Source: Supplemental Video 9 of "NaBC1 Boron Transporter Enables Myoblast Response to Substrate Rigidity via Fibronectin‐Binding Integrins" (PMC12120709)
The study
The authors grow mouse C2C12 myoblasts on polyacrylamide hydrogels of three stiffnesses (soft 0.5 kPa, medium 9 kPa, rigid 35 kPa), with or without soluble boron (borax, 0.59 or 1.47 mM) to stimulate the boron transporter NaBC1, and test whether this transporter has a part in how cells respond to substrate stiffness.

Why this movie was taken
It belongs to a set of nine movies used to measure actin flow at the cell edge with kymographs. The cell expresses LifeAct, a fluorescent label for filamentous actin, shown in grey (488 nm excitation, confocal, 40x oil objective). Single panel, one frame every 2 s; the printed clock runs from 00m00s to 03m58s. Scale bar 20 µm. The gels are probably coated with fibronectin. The caption gives only the video number, so the gel stiffness and boron dose of this cell are not known for sure; nine movies would fit three stiffnesses by three boron doses.

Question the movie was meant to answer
How does the actin in this cell, especially near its edges, move over about 4 min, if at all?

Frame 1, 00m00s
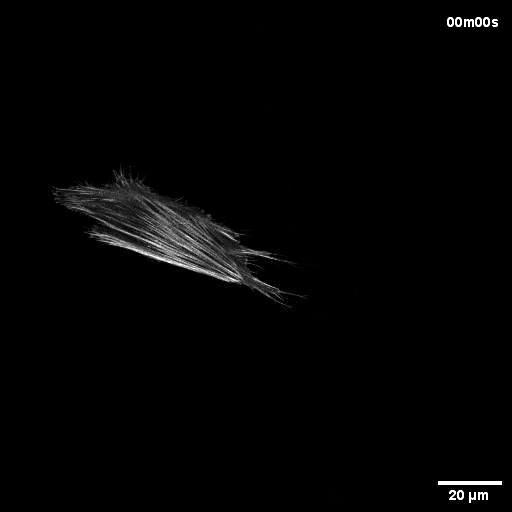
This myoblast is spread, elongated (roughly 85 µm tip to tip) and probably under strong tension. LifeAct shows its filamentous actin gathered into dense, nearly parallel stress fibres along the long axis. Such fibres normally contain myosin II and end at integrin adhesions, so the cell pulls on the gel through them. The thickest bundle lines one long, smooth side, as expected of an edge held taut between anchors, and many fibres converge toward the narrow end, where thin processes extend beyond the body. These could be protrusions or retraction fibres; one frame cannot say. Short spikes, probably filopodia or small retraction fibres, fringe the opposite side and cluster at one corner, and the broad end splits into two fibre-rich lobes. No wide, fibre-free lamellipodium is evident.

In other adherent cells, actin assembles at the edge while polymerisation and myosin drive it inward. Adhesion proteins such as talin act as a clutch: when they couple actin to integrins, flow slows and force reaches the substrate. The experiment asks whether stiffness and NaBC1 stimulation alter that coupling, with edge flow as the readout. The fibres suggest well-engaged adhesions, but adhesions are unlabelled, and a still image shows neither flow nor this cell's gel or boron dose.

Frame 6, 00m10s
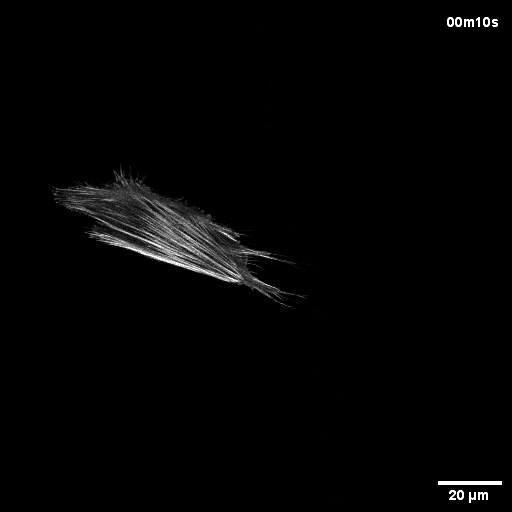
The myoblast holds its contractile architecture steady over these 10 s. The stress fibres, the taut side bundle, both broad lobes and the thin processes at the narrow end all keep their places, and no tip clearly extends or retracts. Stable fibres suggest that tension and anchorage are roughly balanced, though LifeAct outlines a fibre without showing subunit turnover inside it, so the actin could still be exchanging. The whole cell brightens by about 10%, evenly and without changing shape, so this is more probably focus or illumination than new actin. Along the spiky side, small actin-rich bumps change slightly from frame to frame, too little to call assembly.

The interval is too short to judge slow edge flow. In frog XTC cells, actin moves rearward over mature focal adhesions at 10–20 nm/s, or about 0.6–1.2 µm/min (PMC10733299). At 1 µm/min, actin would move less than 0.2 µm here, below what the eye can resolve at this magnification. The stillness therefore argues only against rapid movement of the distinct fibres and spikes, and says nothing yet about clutch engagement.

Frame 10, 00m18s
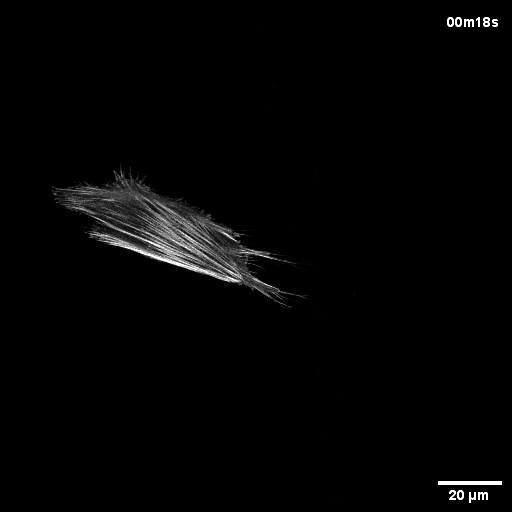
The myoblast still holds its contractile array in place: over these 8 s the stress fibres, the taut side bundle, both broad lobes and the corner spikes keep their positions, and the processes at the narrow end neither clearly lengthen nor shorten. This continued balance fits fibres whose ends are well anchored, so that myosin could keep them under tension without visibly shortening them, although neither force nor adhesions are labelled.

The fine, curved actin spike midway along the spiky side keeps its place and brightness, so it is not turning over on this timescale. In the concave edge between the two groups of processes, a thin web of actin with a brighter rim spans the gap, with hair-like filaments reaching beyond it. The rim suggests a narrow sheet of cell edge supported by the two processes, though no membrane label confirms this.

Over the 18 s so far, flow at 1 µm/min would move actin only about 0.3 µm, so slow edge flow remains untested by eye.

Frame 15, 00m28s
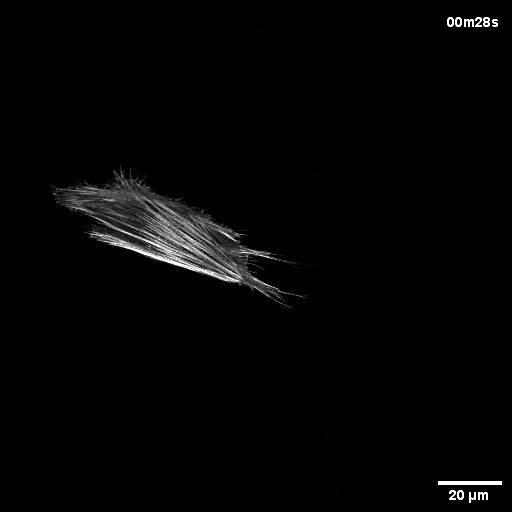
The myoblast still keeps its contractile array and outline in place, so tension and anchorage appear balanced over this interval too. The stress fibres, the taut side bundle, the broad lobes and the corner spikes hold their positions. The long processes at the narrow end keep their length, which makes fast protrusion or retraction there unlikely; they may be anchored at their tips, but adhesions are unlabelled.

Any remodelling is confined to fine actin at the margins: small bumps along the spiky side and hair-like filaments in the concave edge between the two groups of processes vary in shape and brightness. This could be local assembly and disassembly or slight bending, but it barely exceeds the flicker and shows no consistent inward direction.

Over the 28 s so far, flow at 1 µm/min would carry actin about 0.5 µm, near the limit of what can be seen here. The stable spikes and fibres show no obvious shift of that size, but the faint actin between them lacks features to follow by eye, so slower or local flow still needs a kymograph.

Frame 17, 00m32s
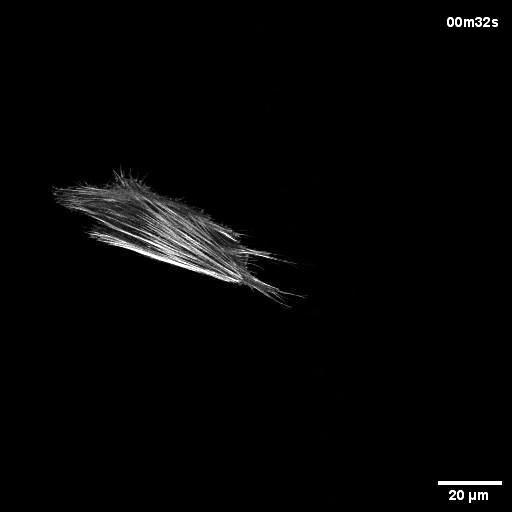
The myoblast did not visibly change shape over these 4 s. Its stress fibres, taut side bundle, broad lobes and corner spikes stay in place, and the processes at the narrow end neither extend nor retract, so the array still looks anchored and balanced rather than shortening or slipping. The hair-like filaments in the concave edge between the two groups of processes also persist. Their earlier variation was therefore probably slight bending or flicker rather than rapid disassembly, although LifeAct would not reveal subunits exchanging within a filament that keeps its shape.

The whole cell brightens by about 7%, too quickly and too evenly for new actin assembly, so focus or illumination probably explains it; local differences beyond that show no flow. At 1 µm/min, actin would move only about 0.07 µm in this interval, so these frames add nothing about slow edge flow or clutch engagement.

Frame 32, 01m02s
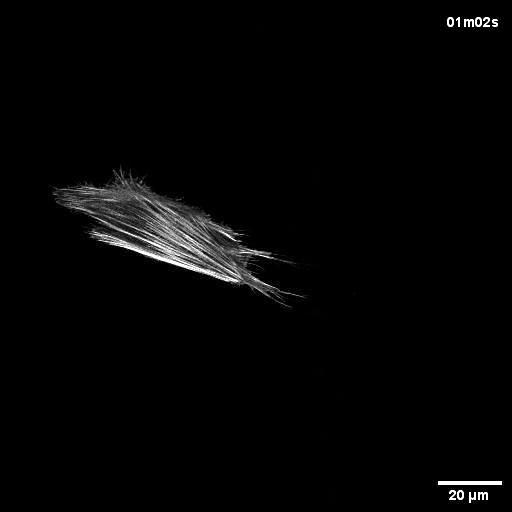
The myoblast keeps its contractile array anchored over these 30 s, while the cell edge between its processes begins to change. The stress fibres, the taut side bundle and the tips of both broad lobes stay in register, and the narrow-end processes keep their length, so tension still seems matched by anchorage.

In the concave edge, the upper corner of the actin web creeps nearly 1 µm outward along the upper process, while the bright rim lower down starts to dim. The web is therefore probably advancing along one support and losing actin elsewhere, and the front moves outward, opposite to retrograde flow. In the corner cluster, one of the longer spikes, beside the tallest, grows fainter toward its tip, probably shortening slightly.

Over the 62 s so far, flow at 1 µm/min would carry actin about 1 µm. No distinct fibre end or spike base moves that far, so bulk sliding of these structures at that rate is unlikely. Sliding along a uniform fibre, or slower flow in the faint edge actin, could still escape the eye.

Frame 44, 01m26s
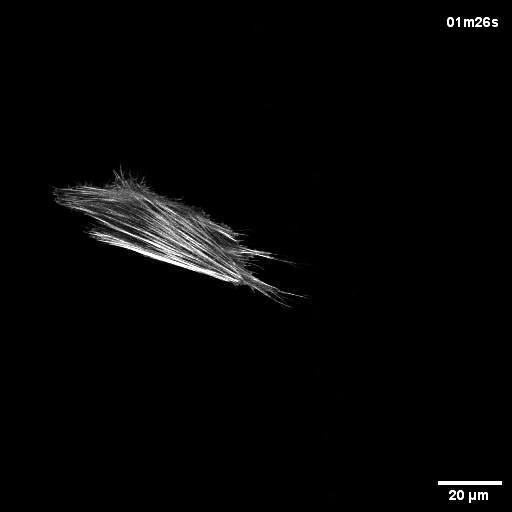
The myoblast keeps its main contractile array anchored for another 24 s while the edge between its narrow-end processes breaks down. The stress fibres, the taut side bundle and both broad lobes stay in register by eye, but fibres in the narrow half have crept roughly 0.3 µm toward the cell centre since the start, perhaps slow contraction or a slight yielding of their anchors.

In the concave edge, the bright rim of the actin web dims and breaks up, and the edge begins to draw back. The hair-like filaments there keep their tips in place and look more distinct because the web around their bases is thinning, as expected of retraction fibres left by a withdrawing edge. At the web's upper corner, an actin spur keeps moving outward along the upper process, by about 0.6 µm. One long corner spike goes on shortening, while the lower narrow-end process may reach slightly farther.

Over the 86 s so far, flow at 1 µm/min would carry actin about 1.4 µm. The main fibres and spike bases show no such shift, so any bulk inward movement is much slower.

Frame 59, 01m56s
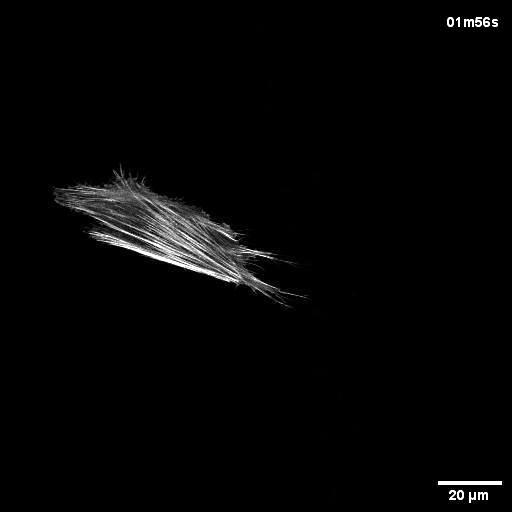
The myoblast keeps its contractile array nearly in place for another 30 s, but its fine edge now both withdraws and grows. The web in the concave edge loses its rim, and the edge has fallen back by about 1 µm since 01m02s, leaving the hair-like filaments standing with their tips unmoved. They therefore look like retraction fibres held at their ends. The actin spur along the upper process still advances, by about 0.6 µm.

Two tips extend: the upper strand of the lower narrow-end process gains about 0.7 µm and its end forks more clearly, and the tallest corner spike lengthens by roughly 0.5 µm, while the spike beside it shortens further. Where the spiky side meets the narrow end, a bright fibre end sits 0.5–1 µm further inward, so an anchor there may have slipped. Midway along the spiky side, the curved spike breaks into fainter fragments.

Over the 116 s so far, flow at 1 µm/min would carry actin about 1.9 µm; the main fibres and spike bases show no such shift. Edges advancing and retreating side by side suggest local control of assembly and adhesion rather than one inward flow.

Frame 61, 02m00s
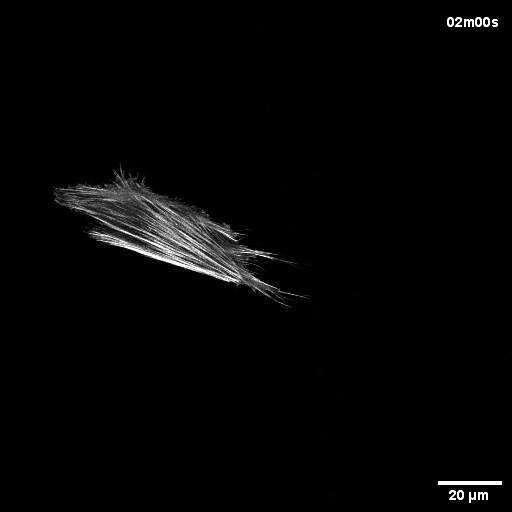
The myoblast did not visibly change over these 4 s: its stress fibres, taut side bundle, both broad lobes and narrow-end processes stay in register, so the contractile array still looks anchored rather than shortening or slipping. At 1 µm/min, actin would move only about 0.07 µm, so the interval adds nothing about slow edge flow.

In the concave edge between the two groups of processes, a curled hair-like filament keeps its bend throughout, so the curl is a real shape rather than flicker. Its tip has stayed in one place since the start of the movie, even as the edge behind it drew back, so it is probably attached to the gel near its end and slack along its length. The straight processes beside it look pulled taut, although adhesions are unlabelled. The small actin-rich bumps at the narrow end of the spiky side vary slightly in outline and brightness, too little to count as assembly or retraction.

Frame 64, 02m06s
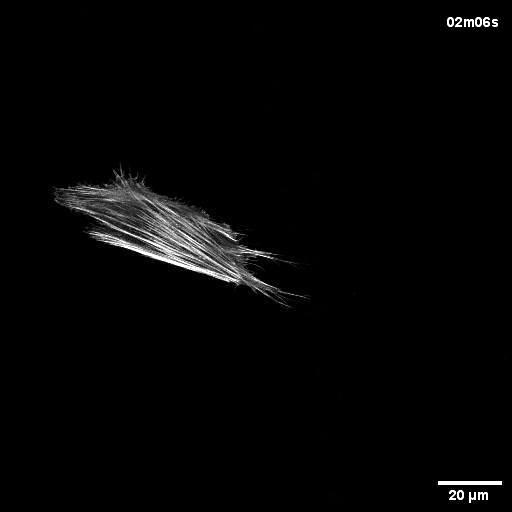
The myoblast did not visibly change over these 6 s. Its stress fibres, taut side bundle, both broad lobes and narrow-end processes stay in register, so the contractile array still looks anchored, with no visible shortening or slipping. In other cells, stress-fibre actin exchanges with a time constant of about 5 min without altering the fibre's shape (PMC9639824), so this stillness does not mean that the actin is static.

The curled filament between the two groups of processes keeps the same bend and tip position, which again fits a filament held near its end rather than one swaying freely. The corner spikes and the small bumps on the spiky side vary only within the flicker. Flow at 1 µm/min would carry actin about 0.1 µm here, so slow edge flow remains untested over this interval.

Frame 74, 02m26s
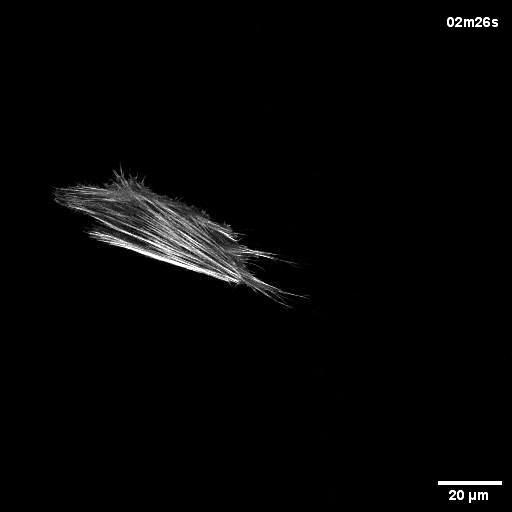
The myoblast keeps its main contractile array in place for another 20 s while short protrusions begin to appear. On the flank of the corner cluster facing the broad end, an edge that had been nearly bare starts to carry thin actin spikes, probably new filopodia. The actin spur along the upper process advances about another 0.8 µm outward, while the fine spikes where the spiky side meets the narrow end begin to fade.

The tall corner spikes have behaved differently since the start: the tallest is now nearly 1 µm longer, its straight neighbour toward the broad end has kept its length, and the one on the other side has lost roughly 2 µm. All three keep their bases. Slow growth and shrinkage side by side fit filopodia under separate control better than a uniform set of passive retraction fibres, although a tip or adhesion marker would be needed to identify each one.

Over the 146 s so far, flow at 1 µm/min would carry actin about 2.4 µm. The spike bases and main fibres show no such shift.

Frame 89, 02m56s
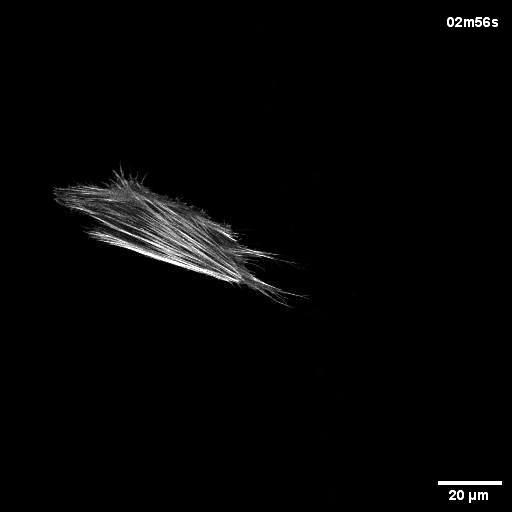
The myoblast keeps its contractile array nearly in place for another 30 s while it raises a row of new protrusions. On the flank of the corner cluster facing the broad end, several slender, nearly parallel actin spikes now project from the edge. Their regular spacing and gradual appearance fit filopodia assembling there, though tilting into focus could contribute.

At the other end of the cluster, the outermost spike, bent earlier, straightens and lengthens by about 0.5 µm, whereas its neighbour stays hooked as it has been for over a minute. A hooked spike is unlikely to be pulled taut to a fixed tip, so the shorter spikes here are probably flexible filopodia with weakly held ends. The actin spur along the upper process travels about another 1 µm and nears merging with it. The fine spikes where the spiky side meets the narrow end fade further.

Over the 176 s so far, flow at 1 µm/min would carry actin about 2.9 µm. The spike bases and main fibres show no such inward shift, and this spur moves outward instead.

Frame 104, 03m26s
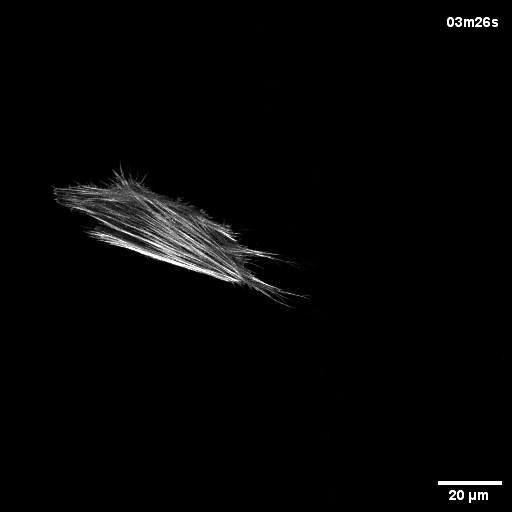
The myoblast keeps its contractile array nearly in place for another 30 s, while the short protrusions on its spiky side go on changing shape. The stress fibres, the taut side bundle and both lobes stay in register by eye.

In the corner cluster, the hooked spike straightens, the outermost spike keeps its new length, and the row of slender spikes on the flank facing the broad end persists. Bending and straightening about a fixed base supports flexible filopodia with free or weakly held ends. Midway along the spiky side, small actin-rich bumps become clearly more distinct, probably through local assembly, though tilting into focus could help; the edge behind them does not advance. Where this side meets the narrow end, the fine spikes shorten by about 1 µm, so retraction and assembly proceed along one edge together. The outward-moving spur has merged with the upper process.

Over the 206 s so far, flow at 1 µm/min would carry actin about 3.4 µm. The spike bases and main fibres show no such inward shift, but flow through the faint edge actin, or along filopodia that keep their length, could still go unseen.

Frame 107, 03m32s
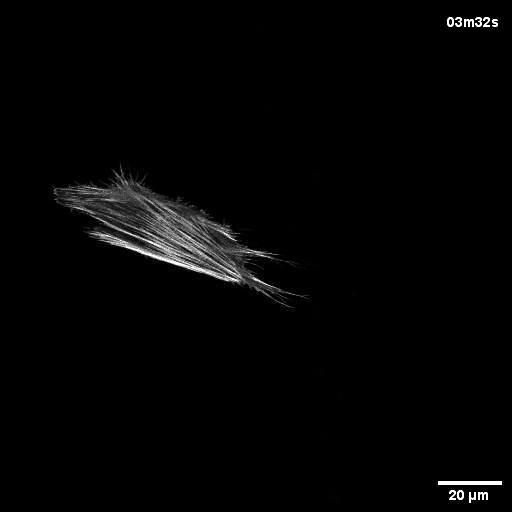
The myoblast did not visibly change shape over these 6 s. Its stress fibres, taut side bundle, both lobes and narrow-end processes stay in register, so the contractile array still looks anchored, with neither shortening nor slipping. The whole cell dims by nearly 10%, more than the usual flicker, but evenly and too fast for general actin disassembly, so focus or illumination is the likelier cause.

The corner spikes keep nearly the same splay and tilt throughout, although some bent and straightened over the preceding half-minutes. Their shape therefore seems to change over tens of seconds rather than by rapid fluttering, which would fit slow actin remodelling at the base or weak contact with the gel along the shaft; neither can be seen here. The small bumps midway along the spiky side persist without growing, so they show no sustained assembly. Flow at 1 µm/min would carry actin only about 0.1 µm, so slow edge flow remains untested over this interval.

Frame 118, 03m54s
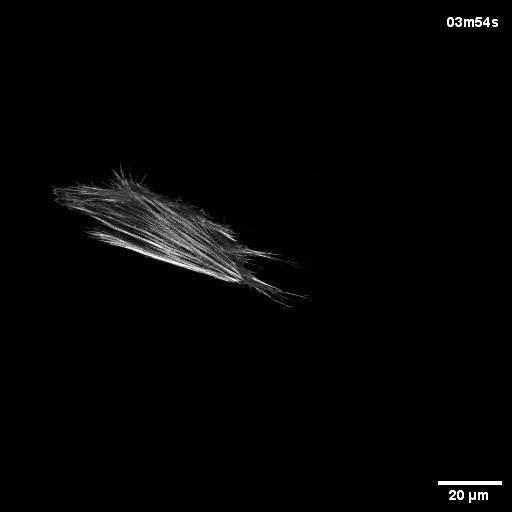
The myoblast keeps its contractile array nearly in place for another 22 s, while small actin structures on its spiky side go on remodelling. The stress fibres, taut side bundle, both lobes and narrow-end processes stay in register by eye, and the corner spikes keep their bases and nearly the same splay.

Midway along the spiky side, the actin-rich bump nearer the narrow end stays distinct while one closer to the corner becomes fainter than the cell's general dimming explains. Where this side meets the narrow end, the fine spikes almost disappear. Such uneven change suggests local assembly and disassembly rather than a coordinated advance, although structures tilting through focus could look similar.

Over the 234 s so far, flow at 1 µm/min would carry actin about 3.9 µm. Fibres in the narrow half have instead shifted only about 0.4 µm toward the cell centre, mostly in the first 90 s, and actin features in the upper broad lobe have drifted inward at roughly 0.1–0.2 µm/min. Flow this slow fits strong anchorage but does not demonstrate clutch engagement, since weak myosin pull or slow assembly would look the same.

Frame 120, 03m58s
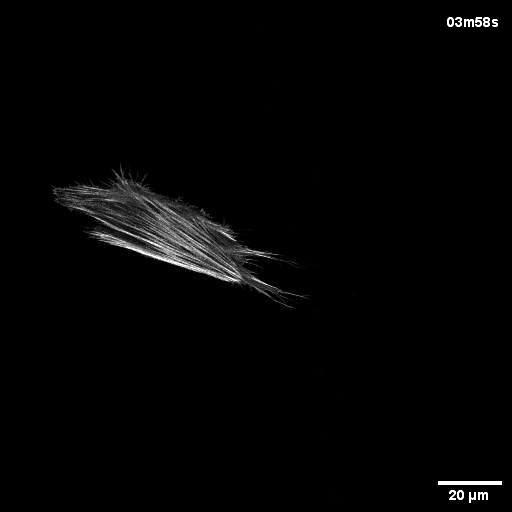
The myoblast did not visibly change over these last 4 s. Its stress fibres, taut side bundle, both lobes, corner spikes and narrow-end processes stay in register, and the tip of the lower process only dims slightly, within the flicker, so it is not retracting.

Over the whole 238 s, the cell kept its main array nearly fixed while its fine edge reorganised: the web between the processes withdrew by about 1 µm, new spikes rose beside the corner cluster, some tips grew and others shortened by 1–2 µm, and an actin spur moved about 5 µm outward along the upper process. Flow at 1 µm/min would have carried actin about 4 µm, yet narrow-half fibres shifted only about 0.4 µm inward and broad-lobe actin perhaps 0.1–0.2 µm/min. The array is therefore probably well anchored, with slow contraction or slippage. Low myosin pull or slow edge assembly could look the same, and subunits may still exchange within the fibres. One cell of uncertain gel and boron dose cannot show what stiffness or NaBC1 contributes.

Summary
This myoblast maintains a contractile array of nearly parallel stress fibres, with the thickest bundle along its smooth, taut side. In adherent cells, such fibres usually contain myosin II and pull on the substrate through integrin adhesions. The clutch formed by adhesion proteins also slows inward actin flow at the edge. LifeAct reports only filamentous actin, so force, myosin and adhesion here are inferred.

From 00m00s to 03m58s, the main fibres and both broad lobes stayed nearly in place. Fibres in the narrow half crept about 0.4 µm toward the cell centre, mostly before 01m30s. This probably reflects strong anchorage with slow contraction or slippage, although low myosin activity could look similar. The whole cell brightened by about half until 01m46s and then dimmed; other cells of the set also brightened early, so this says little about actin amount.

Remodelling was confined to the fine edge. The actin web between the narrow-end processes broke down and withdrew about 1 µm (01m02s–01m56s), leaving hair-like filaments behind. An actin spur moved outward along the upper process from the start until about 03m00s. The tallest corner spike lengthened by about 1 µm while the one beside it shortened by about 2 µm, new spikes rose on the flank facing the broad end (02m06s–02m56s), and spikes where the spiky side meets the narrow end retracted (02m06s–03m54s). The cell did not visibly migrate or form a broad lamellipodium.

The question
The cell's actin moves, but slowly and locally. Flow at 1 µm/min, within the range reported over mature adhesions in XTC cells (PMC10733299), would have carried features about 4 µm. Instead, narrow-half fibres moved inward at about 0.1 µm/min, features in the upper broad lobe at roughly 0.1–0.2 µm/min, and the middle of the array hardly at all, so fast bulk retrograde flow did not occur in these structures. The tall spikes showed no inward flow along their shafts, and the fastest directed movement, the spur at about 1.7 µm/min, was outward.

These slow rates are close to the limit of what the movie can resolve, and sliding along uniform fibres would be missed. The effects of stiffness and NaBC1 stimulation cannot be judged from one cell of unknown condition.

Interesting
1. The spur advanced about 5 µm along the upper process in 3 min while the web beside it withdrew. It could be a filament bundle growing outward, or a slack strand zipping onto the process. I am confident of the movement, not of its cause; imaging a formin or myosin X with a membrane label would separate these.

2. Hair-like filaments kept their tips fixed as the web withdrew, so they are probably retraction fibres. Shorter corner spikes instead bent, straightened or grew, as filopodia do. Confidence is moderate; paxillin and myosin X imaging in fast z-stacks would test it and exclude focus changes.

3. Where the spiky side meets the narrow end, a bright fibre end moved 0.5–1 µm inward between about 01m10s and 01m40s, and the spikes there shortened afterwards. An adhesion may have slipped or let go. Confidence in the retraction is good, in the cause low; a labelled adhesion protein and beads in the gel would test it.

4. The two long sides differ: one has a thick, smooth bundle, the other short spikes and bumps. Tension may suppress protrusion along the bundle, but that is a guess; cutting the bundle by laser would test whether it recoils and protrusions appear.

